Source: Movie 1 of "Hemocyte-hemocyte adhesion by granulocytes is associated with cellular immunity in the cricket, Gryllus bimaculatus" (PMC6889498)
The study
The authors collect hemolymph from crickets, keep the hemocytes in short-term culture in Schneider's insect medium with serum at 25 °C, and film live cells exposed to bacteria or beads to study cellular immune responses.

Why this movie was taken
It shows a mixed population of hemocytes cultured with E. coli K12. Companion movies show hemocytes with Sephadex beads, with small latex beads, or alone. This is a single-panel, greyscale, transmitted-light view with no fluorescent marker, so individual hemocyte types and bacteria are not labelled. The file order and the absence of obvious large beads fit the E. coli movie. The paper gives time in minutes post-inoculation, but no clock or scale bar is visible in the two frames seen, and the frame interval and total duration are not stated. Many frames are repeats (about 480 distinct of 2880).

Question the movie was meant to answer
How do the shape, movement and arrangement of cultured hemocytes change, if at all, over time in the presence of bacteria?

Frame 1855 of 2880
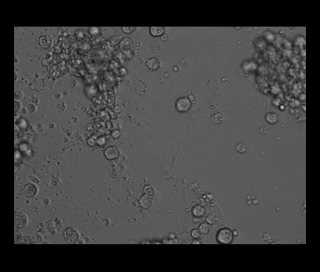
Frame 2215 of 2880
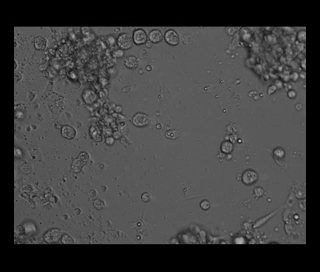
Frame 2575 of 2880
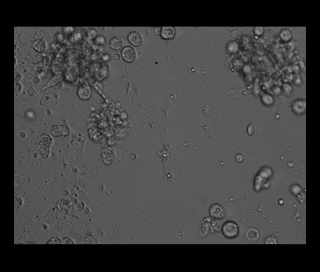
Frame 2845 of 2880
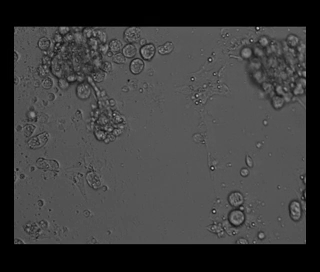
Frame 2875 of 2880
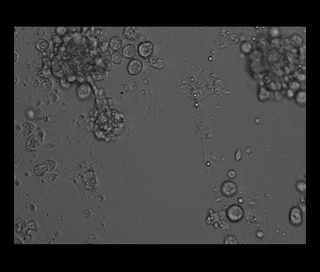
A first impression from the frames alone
A spread hemocyte appears to haul a small cluster several cell diameters into an aggregate, in two bursts. Seen: a thin branched cell in open ground links with a large round cell and its granular neighbours (2300), becomes a branched sheet pointing toward the aggregate (2382), and the group then sits just under the margin (2464) and against it (2546). My frame-by-frame notes describe a long run, a pause and a shorter jump. A teardrop-shaped cell nearby travels far less. Known: adherent cells can exert actomyosin traction. Inference: one spread cell may act as a winch that recruits non-crawling cells, so nodule-like masses could grow by cargo hauling as well as by individual migration. This is one event, and the bridge is not continuously resolved.

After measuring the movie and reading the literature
Stretched blood cell tows neighbours into a clump
In a cricket blood-cell culture, one small group of round cells linked to a flattened, crawling cell moved about five cell widths into a cell clump, mostly in two sudden jumps that loose cells right beside it did not share.

The decisive tests of mechanism (labelled actin or myosin, inhibition, cutting the link, faster imaging) cannot be done on this file, so what follows is about motion, not force.

The event is real. A round hemocyte with small satellites and granular companions lies in open ground below the upper-right aggregate, joined by thin strands to a flattened branched cell. From frame 2301 to 2521 it travels 72 px net, about five of its own diameters, and ends embedded at the aggregate margin. Its usual step is 2 px; two steps are 20.9 and 14.3 px. Substrate drift in those steps was under 0.7 px, and 0 of 5 tracked neighbours shared either jump. The neighbours do drift, one by 45 px, but not in step with the cargo and not towards the aggregate.

The sheet withdraws one arm and extends another towards the aggregate before the cargo jumps. At both jumps the distance between cargo and sheet shortens sharply, for all four landmarks tracked, with weaker tracks at the second. I first read this as a stretch-then-snap cycle. That did not survive testing: before the first jump two landmarks move away from the cargo but two approach it, and only one of four shows reloading between jumps. In another event at 1276 the strand shortened from 47 to 36.5 px before the jump and then halved to 18 px. Towing remains the best reading; its mechanics are open, and pulling by the companion cells is not excluded.

The winch-into-aggregate wording also needs narrowing. Both large jumps finish at the sheet while its arm looks 8-10 px short of the aggregate; visible contact comes around 2421. The dish is the likelier anchor. The sheet may be two cells, and docking was helped by the aggregate's own advance.

An automatic search over four movies found 16 sudden jumps. By eye 5 look tethered: four here (1071, 1276, 2376, 2526) and one in Movie C, which has no bacteria. Only 1 of the 5 docked in an aggregate. Movies 2 and 3 gave none, with poorer sensitivity, and the detector missed one known jump. So bacteria are not required, but rates cannot be compared, and growth of aggregates by hauling in general is not shown.

The source paper already says granulocytes use nets to gather hemocytes and that groups are drawn together. Its Figure 2A skips over this event. Dragging of passive cells by mobile partners is known in cancer co-cultures. What remains new is modest: a resolved towing event with internal controls, and one clear tethered jump without bacteria.

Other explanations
1) Granular companion cells on the cargo pull or crawl, the sheet being only a foothold: ~15%. For: they form part of the link and are elongated at 2381-2391. Against: sheet advances first; the spread cell end is stationary or advancing in both measured events.
2) Passive recoil of an extracellular strand or clot: ~7%. For: composition unlabelled; fast steps. Against: the sheet has live arms that extend and retract.
3) Independent crawling by the cargo: ~2%. Against: slow before the jumps, satellites move with it.
4) Flow, stage shift or splice: ~1%. Against: drift <0.7 px, 0 of 5 neighbours share the jumps.
Bacteria-specific response: not required, from one clear event in Movie C; frequencies with and without bacteria cannot be compared from one movie each.

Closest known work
Nearest: PMC6889498 (source, opened): same movie, same general claim that nets gather hemocytes. Left as new: the resolved two-jump motion, neighbours as internal controls, the order (jumps before visible aggregate contact), and one clear tethered jump without bacteria.
PMC7477119 (opened, passages): "migration-by-tethering", cancer cells stick to more mobile osteogenic cells and are "dragged". Same passive-cargo principle; different cells, no immune aggregate.
PMC8713890 (opened, passages): sea cucumber coelomocytes crawl individually into aggregates; not towing.
PMC10321396 (opened, passages): review of early nodule formation in Lepidoptera; no towing in the passages returned.
PMC4118905 (opened, passages): beetle hemocytes extend filopodia and phagocytose; no towing in the passages returned.
PMC5668372 (search abstract only, not opened): platelets pull fibrin hand-over-hand; mechanical analogue.

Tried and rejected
Load-and-snap (stick-slip) cycle: proposed from one sheet speck, then tested on three more landmarks and a second event and not upheld. Stage drift, repeats, splices: rejected. Shared flow: rejected. First tracker (9 px window) could not follow the jumps; replaced and checked on every image 2301-2521. First speck track wandered and was redone. Of 16 detected jumps, 11 were not counted as tows: they were loose, rotating, mis-matched or unlinked objects, or shifts inside an aggregate. Bacteria-specific reading: dropped after Movie C.

